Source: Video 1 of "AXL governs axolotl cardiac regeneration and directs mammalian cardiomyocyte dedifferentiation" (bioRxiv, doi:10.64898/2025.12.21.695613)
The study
The authors injure the tip of the axolotl heart ventricle with a liquid-nitrogen-chilled probe (cryoinjury) and study the cell types and signals involved in the response, using sequencing, spatial transcriptomics, imaging and transgenic animals.

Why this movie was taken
It is the baseline recording, before any injury, of a heart that was filmed again 14 and 28 days after cryoinjury (Videos 2 and 3). The animal (about 8-11 cm long) is a GCaMP6 transgenic, anaesthetised in benzocaine and lying on its back, with the chest opened and the beating heart exposed. GCaMP6 is a calcium sensor that becomes brighter when calcium binds. There is a single panel, a burst of widefield fluorescence images pseudo-coloured by intensity with the Fiji 'fire' LUT (dark blue/purple low, through red and orange, to yellow/white high). The authors trace the ventricle outline at systole and diastole in such recordings. Frame interval and scale are not given; there is no printed clock or scale bar. Structures are not labelled in the frames.

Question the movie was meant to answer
How do the calcium signal and the outline of the uninjured heart behave as it beats?

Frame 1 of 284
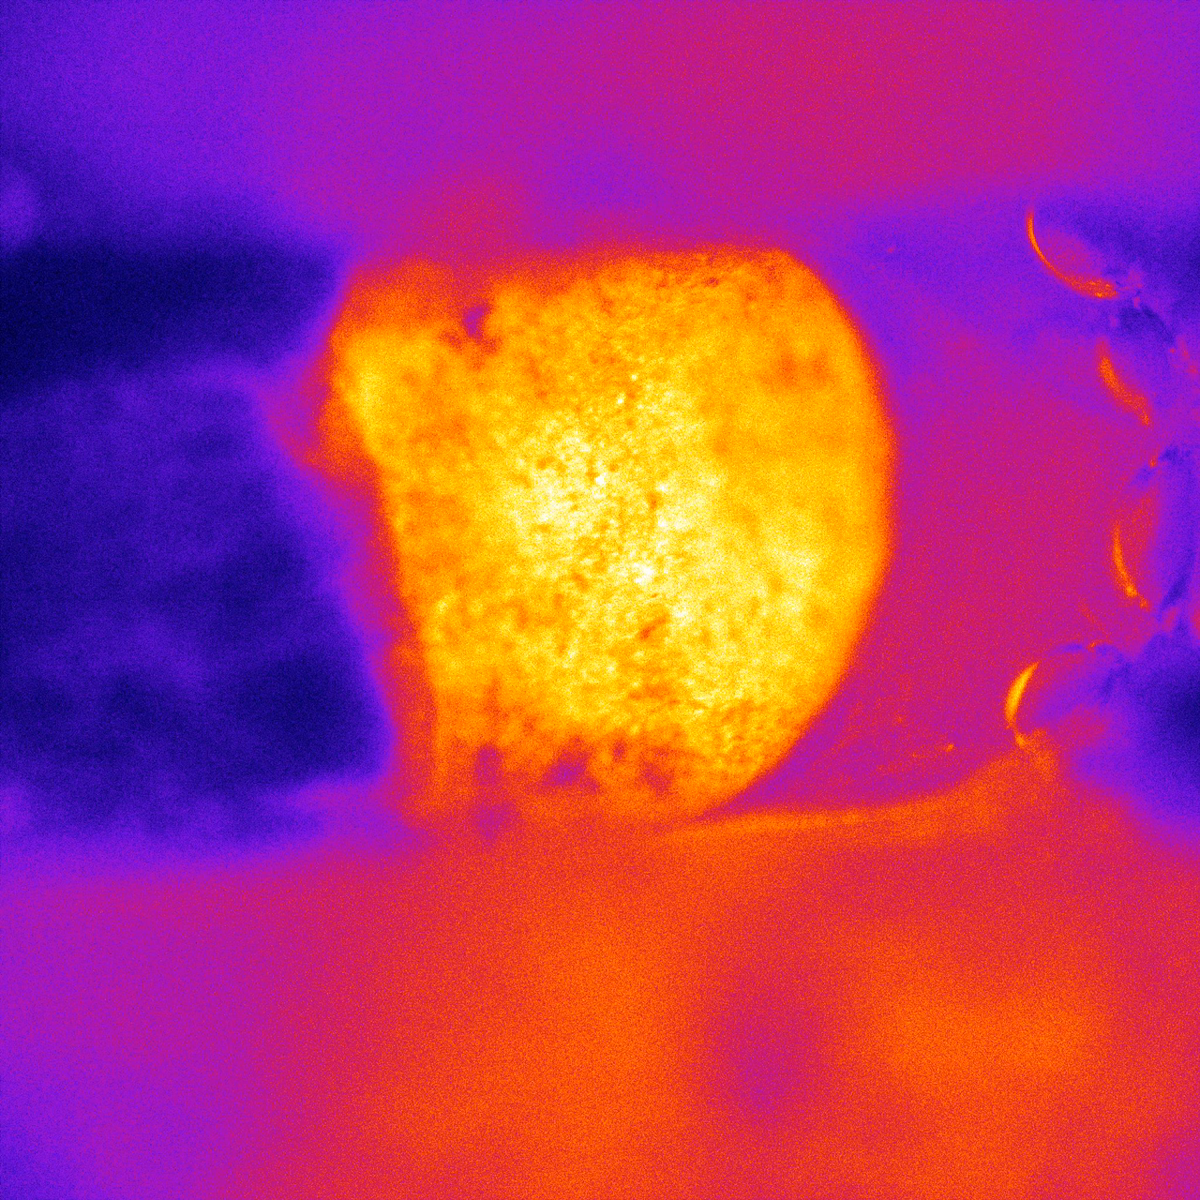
The axolotl heart drives blood with a single, spongy ventricle, fed by two atria and emptying into a muscular outflow tract. In amphibian hearts, pacemaker cells in the sinus venosus start each beat; excitation crosses the atria, slows at the atrioventricular canal, then spreads from myocyte to myocyte through gap junctions. Depolarisation opens L-type calcium channels, and the calcium that enters, with some released from internal stores, binds troponin and lets the myofilaments shorten. Relaxation follows as calcium is pumped out or re-stored. GCaMP6 reports this rise and fall with a slight lag, while the moving ventricular outline reports contraction, so the recording can test how the two are coupled before cryoinjury removes part of the muscle.

The large, rounded chamber is most likely the ventricle, its smooth free border probably toward the apex. Its myocardium already gives strong GCaMP6 signal from edge to edge, consistent with most of the wall being in a calcium transient, although resting fluorescence cannot be separated out until the signal falls. The fine mottling probably reflects the trabecular wall and overlying pigment or blood. The dim region beside the presumed base may be blood-filled atrium or outflow tract. The ventricle looks broad, but one frame cannot distinguish filling from early contraction.

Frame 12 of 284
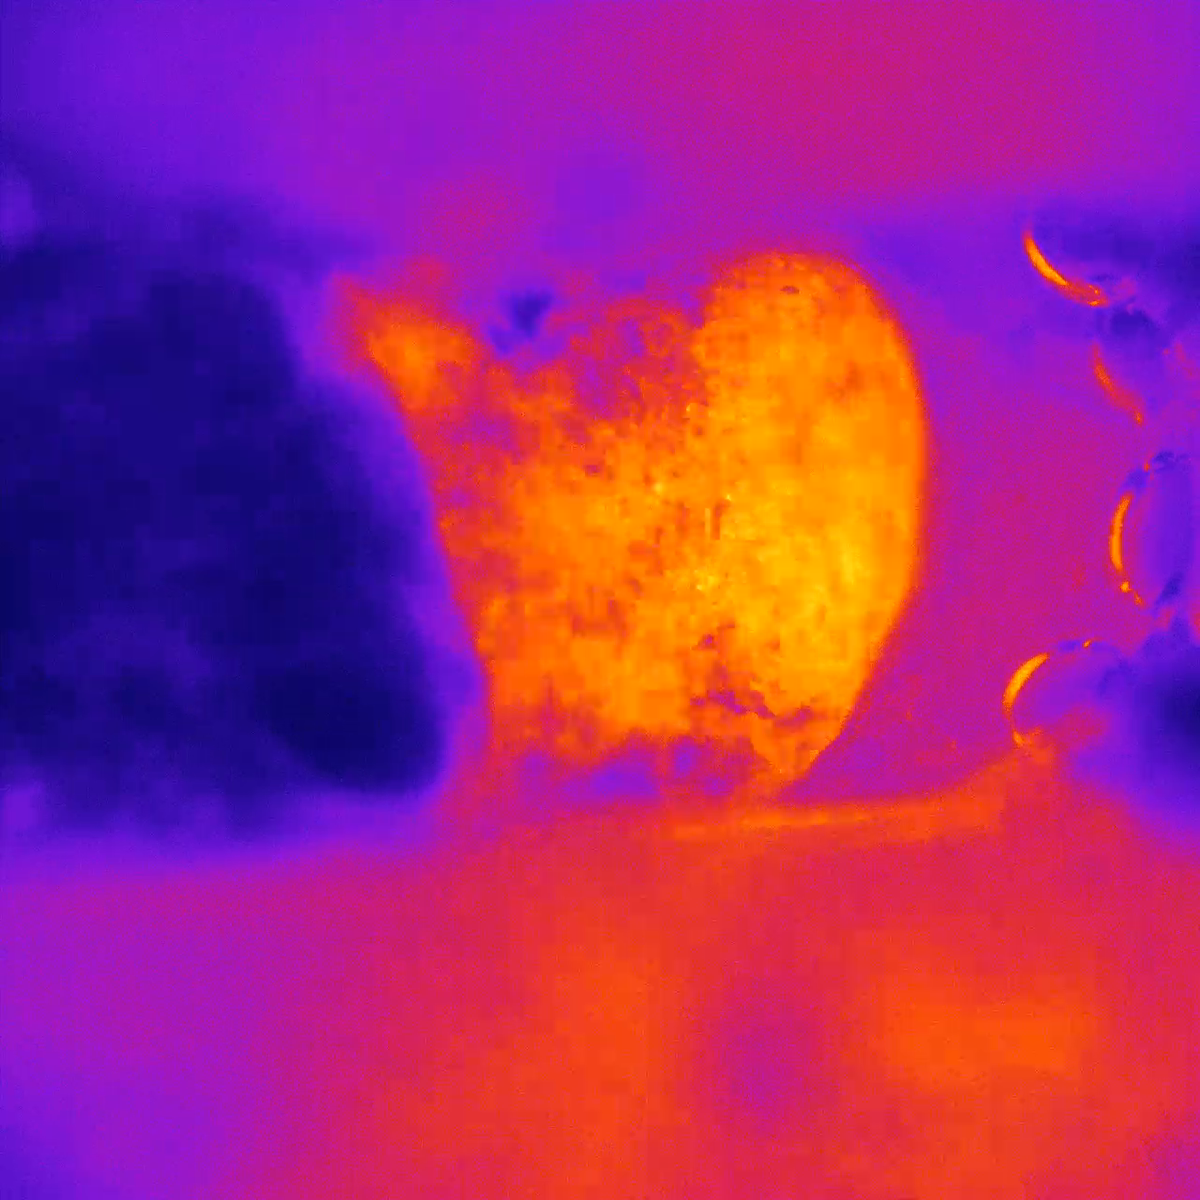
The ventricle is clearing calcium from the first frame, so its transient has already peaked and it is late in systole. GCaMP6 signal falls steadily, by about a third across the myocardium, while the surrounding body tissue dims by only about 6%, which argues against a change in illumination. The fall is uneven: the presumed basal part and one flank dim first, and the apical part stays brightest. This would fit basal myocytes being activated or repolarising earlier, with SERCA and the sodium-calcium exchanger removing their calcium, but blood shading or tilt of the wall could add to it.

The basal edge moves toward the apex further than the free border moves away, so the outline shortens by about a seventh as the whole heart shifts apexward, and one flank becomes indented. The texture of the central and apical wall, however, stretches by about 8% along the same axis. The outline is therefore not simply reporting muscle shortening; the heart is probably tilting, or the base is being covered. Meanwhile the dim basal region enlarges against the ventricle. This is probably an atrium refilling with light-absorbing blood while the ventricle is still in systole, which strengthens the earlier atrial reading. Because calcium is already falling, the broad ventricle at the start was not caught before ejection.

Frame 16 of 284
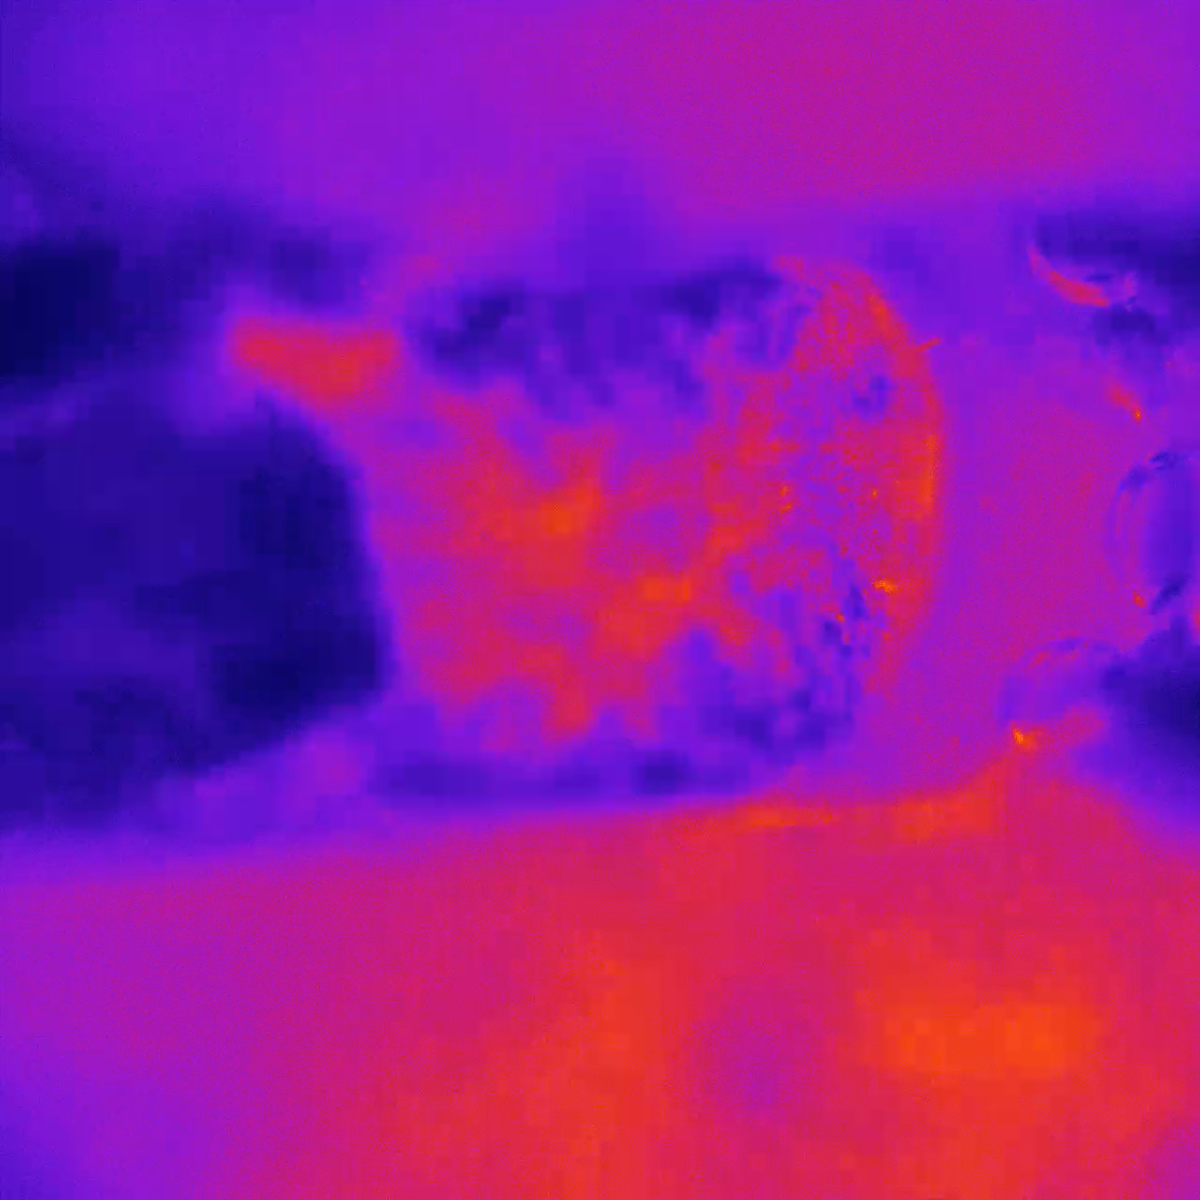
The ventricle has switched from ejection to relaxation and filling. Its GCaMP6 signal collapses, faster in the second half of the interval, until most of the wall is dimmer than the neighbouring body tissue. At the same time the basal edge retreats from the apex, the free border moves slightly outward and the indented flank fills out. The presumed atrium shrinks back as the ventricle lengthens, which fits blood passing between them. Whether the atrium is contracting or emptying passively is unclear, since no atrial calcium rise is visible.

Calcium removal lets the myofilaments release, but it probably does not explain all the dimming. Dark patches spread along both flanks and into the apical region, probably as blood enters the trabecular spaces and absorbs light. The apical part is no longer uniformly brightest, so the earlier basal-first dimming is weaker evidence for regional repolarisation. The narrow basal strip, perhaps outflow tract, keeps more signal and is drawn out away from the apex; in other amphibian hearts this muscle is activated after the ventricle.

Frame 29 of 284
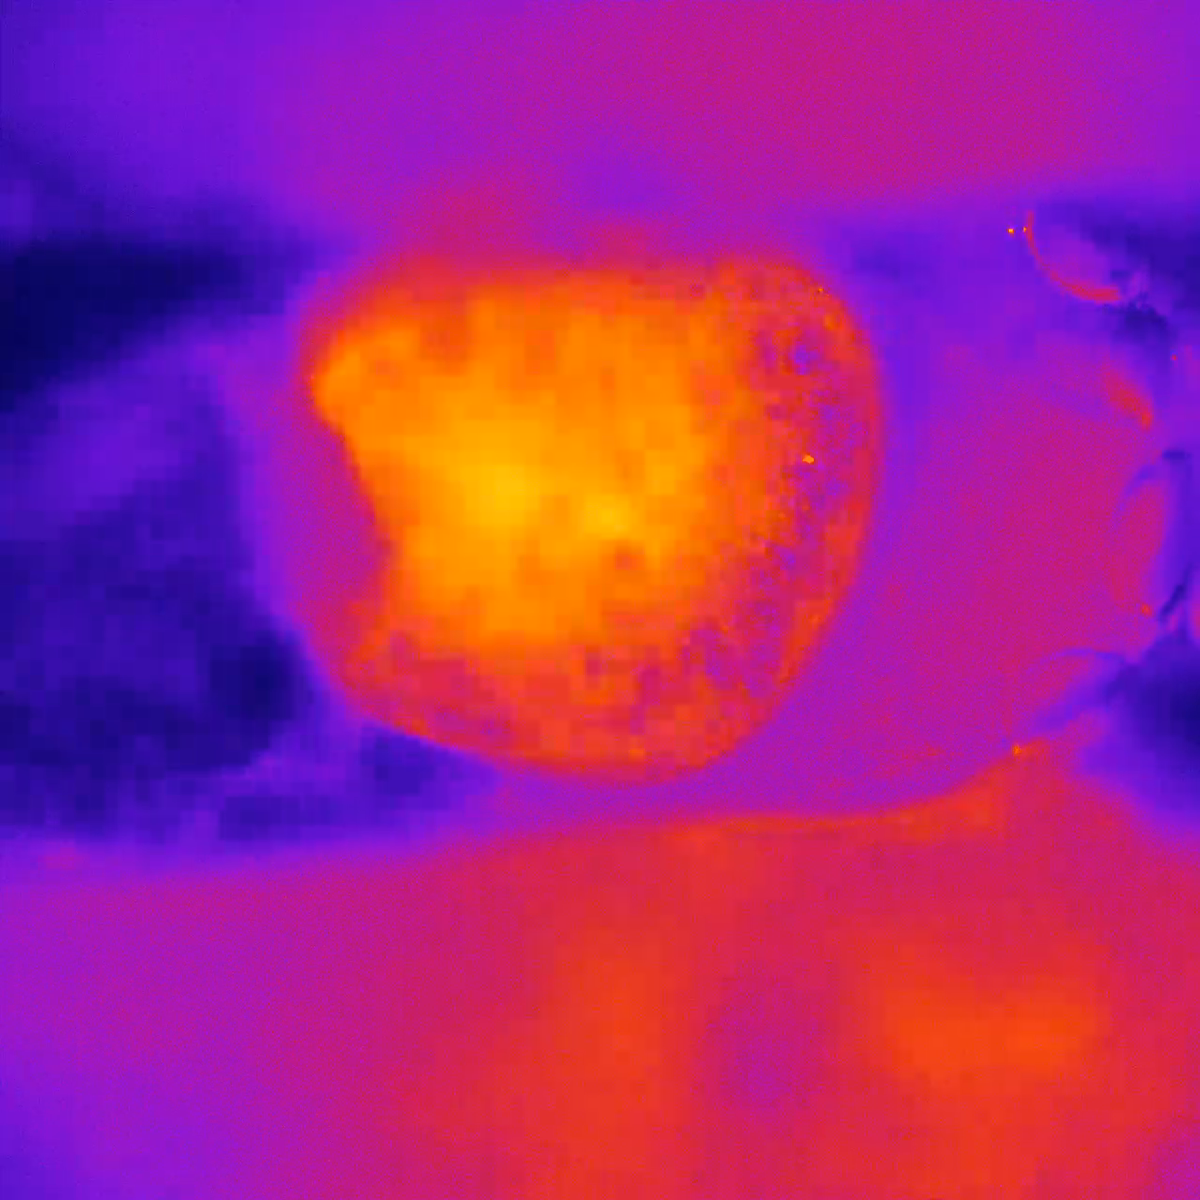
The ventricle finishes filling and fires its next beat. Its GCaMP6 signal first falls to a minimum while the presumed atrium shrinks further and the chamber extends toward it, so blood is probably still passing forward. The basal strip fades after most of the ventricular wall, which fits outflow-tract muscle activated late.

Calcium then returns faster than it was cleared, as expected when L-type channels open together but SERCA and the exchanger work gradually. The rise starts in the basal and central myocardium and reaches the apical margin and one flank only about one or two frames later. This suggests excitation spreading quickly from near the atrioventricular canal, and it strengthens the earlier idea that basal myocytes lead, although thicker wall or less shading blood could exaggerate the centre.

Calcium is still climbing steeply, yet the chamber is already about a tenth shorter than at its fullest, because the free border moves baseward while the base holds nearly still. A small part of that movement came before the calcium rise and may be passive, or may reflect the sensor's lag, but most accompanies it. Contraction therefore seems to begin with the upstroke rather than after it.

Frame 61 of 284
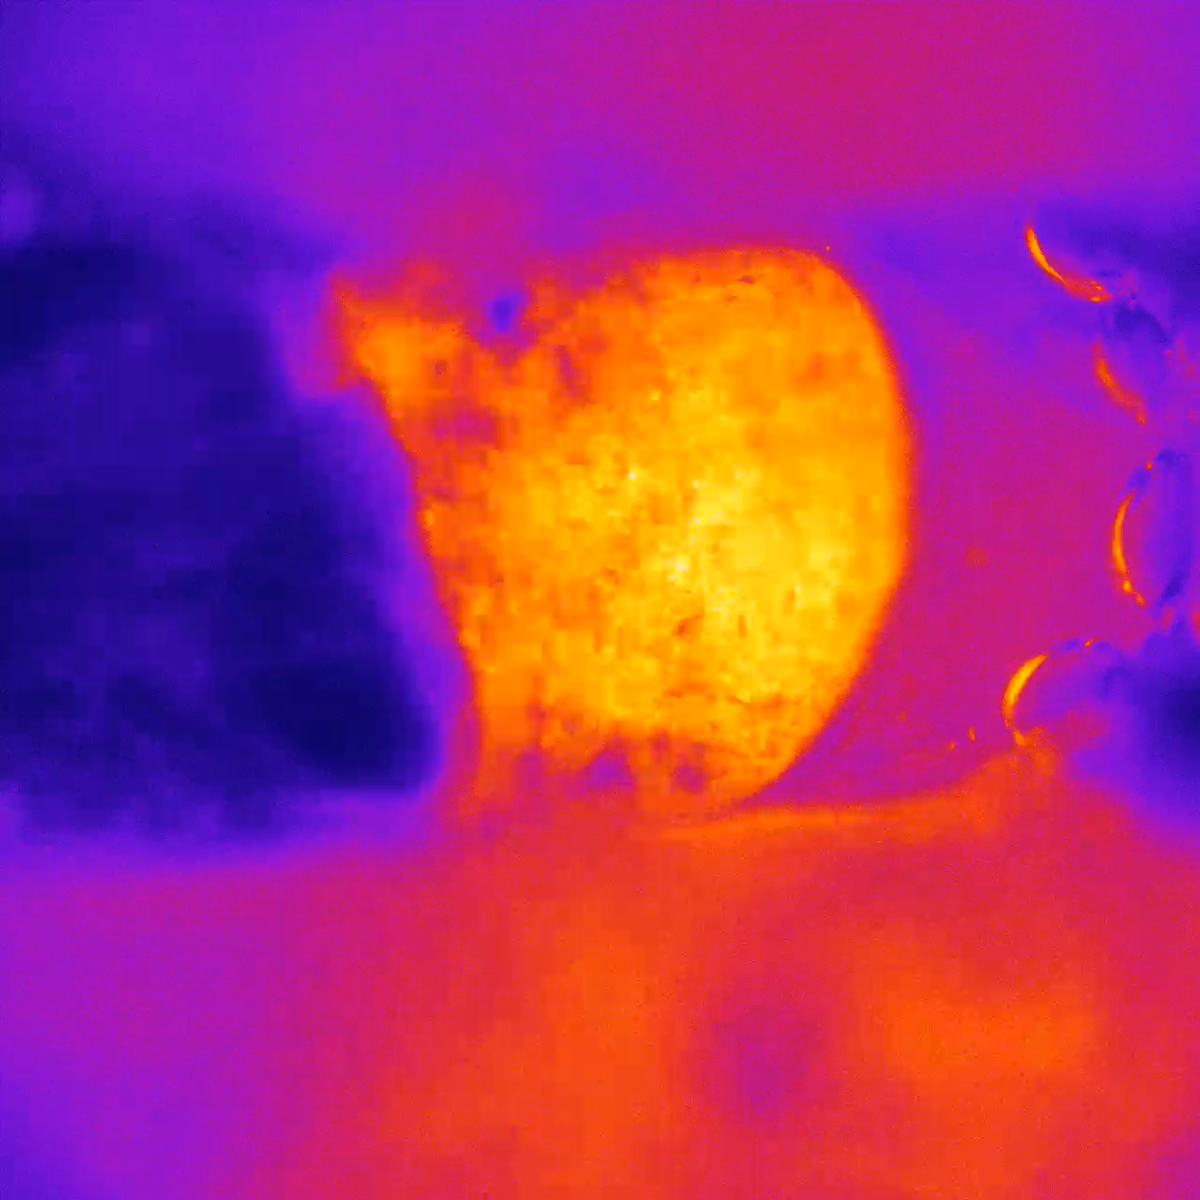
The ventricle completes its calcium upstroke, contracts and begins clearing calcium. The apical margin, which lagged, soon joins the rest, so the whole syncytium is activated; signal reaches the top of the display range, hiding the true peak. Most of the rise takes about nine frames and the signal then stays high for about fourteen, while the decline is gradual and unfinished, consistent with a long action potential and slow removal.

The chamber becomes shorter and narrower together while calcium completes its rise, so the myocytes are already shortening as calcium accumulates. Toward the end of the bright phase it shortens again along its base-apex axis, but the flanks spread at the same time, so this second step is probably partly rotation or reshaping. As signal falls, the free border swings back apexward first and the basal edge then follows, while the presumed atrium enlarges beside it, probably refilling. Sharper wall texture at this stage again suggests tilt or lift, so outline alone is not volume.

Basal and flank myocardium dim before the apical part, repeating the first beat and favouring a real regional sequence, though blood shading remains possible.

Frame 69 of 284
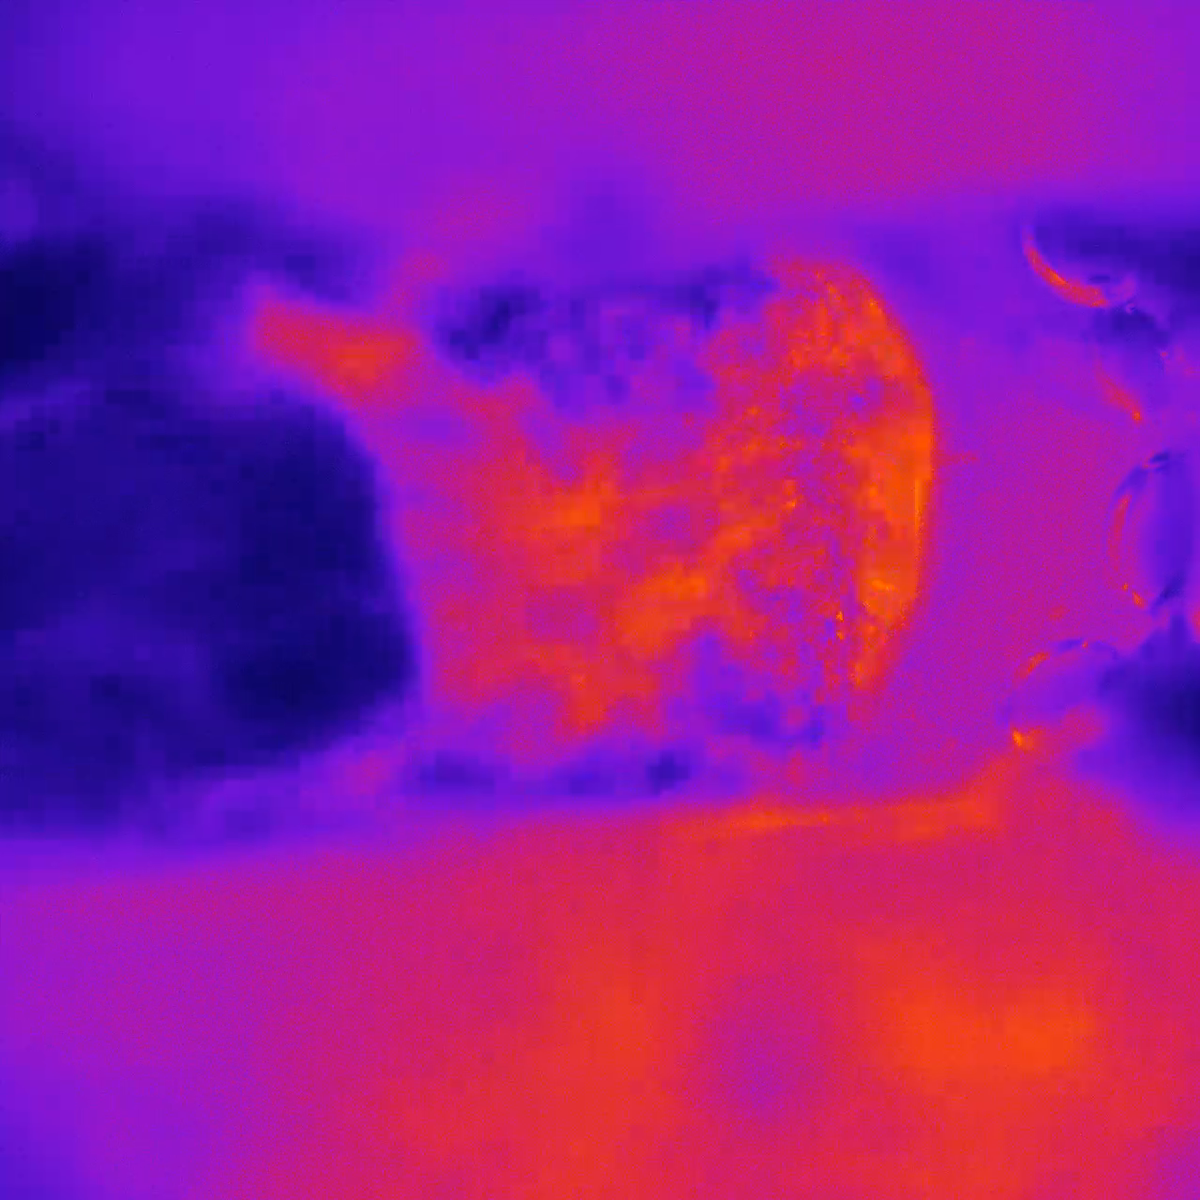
The ventricle passes from late ejection into relaxation and filling, about 53 frames after the same stage of the first beat, so the rhythm looks regular so far. GCaMP6 signal first falls gradually while the outline barely changes, with one basal flank leading. It then collapses as the basal edge retreats from the apex, the free border moves slightly outward and the presumed atrium shrinks. Calcium decline therefore precedes visible lengthening, as expected if myofilaments release only once SERCA and the exchanger have lowered calcium enough.

The late collapse probably combines calcium removal with returning blood. Dark patches spread along both flanks from the base, and fine dark mottling invades the apical half, as if blood were filling spaces between trabeculae and absorbing light. The apical rim, which lit late, keeps its signal longest, supporting a regional sequence, though less shading blood there could contribute. The presumed outflow strip again stays brighter than adjoining basal muscle and is drawn away from the apex, consistent with later activation.

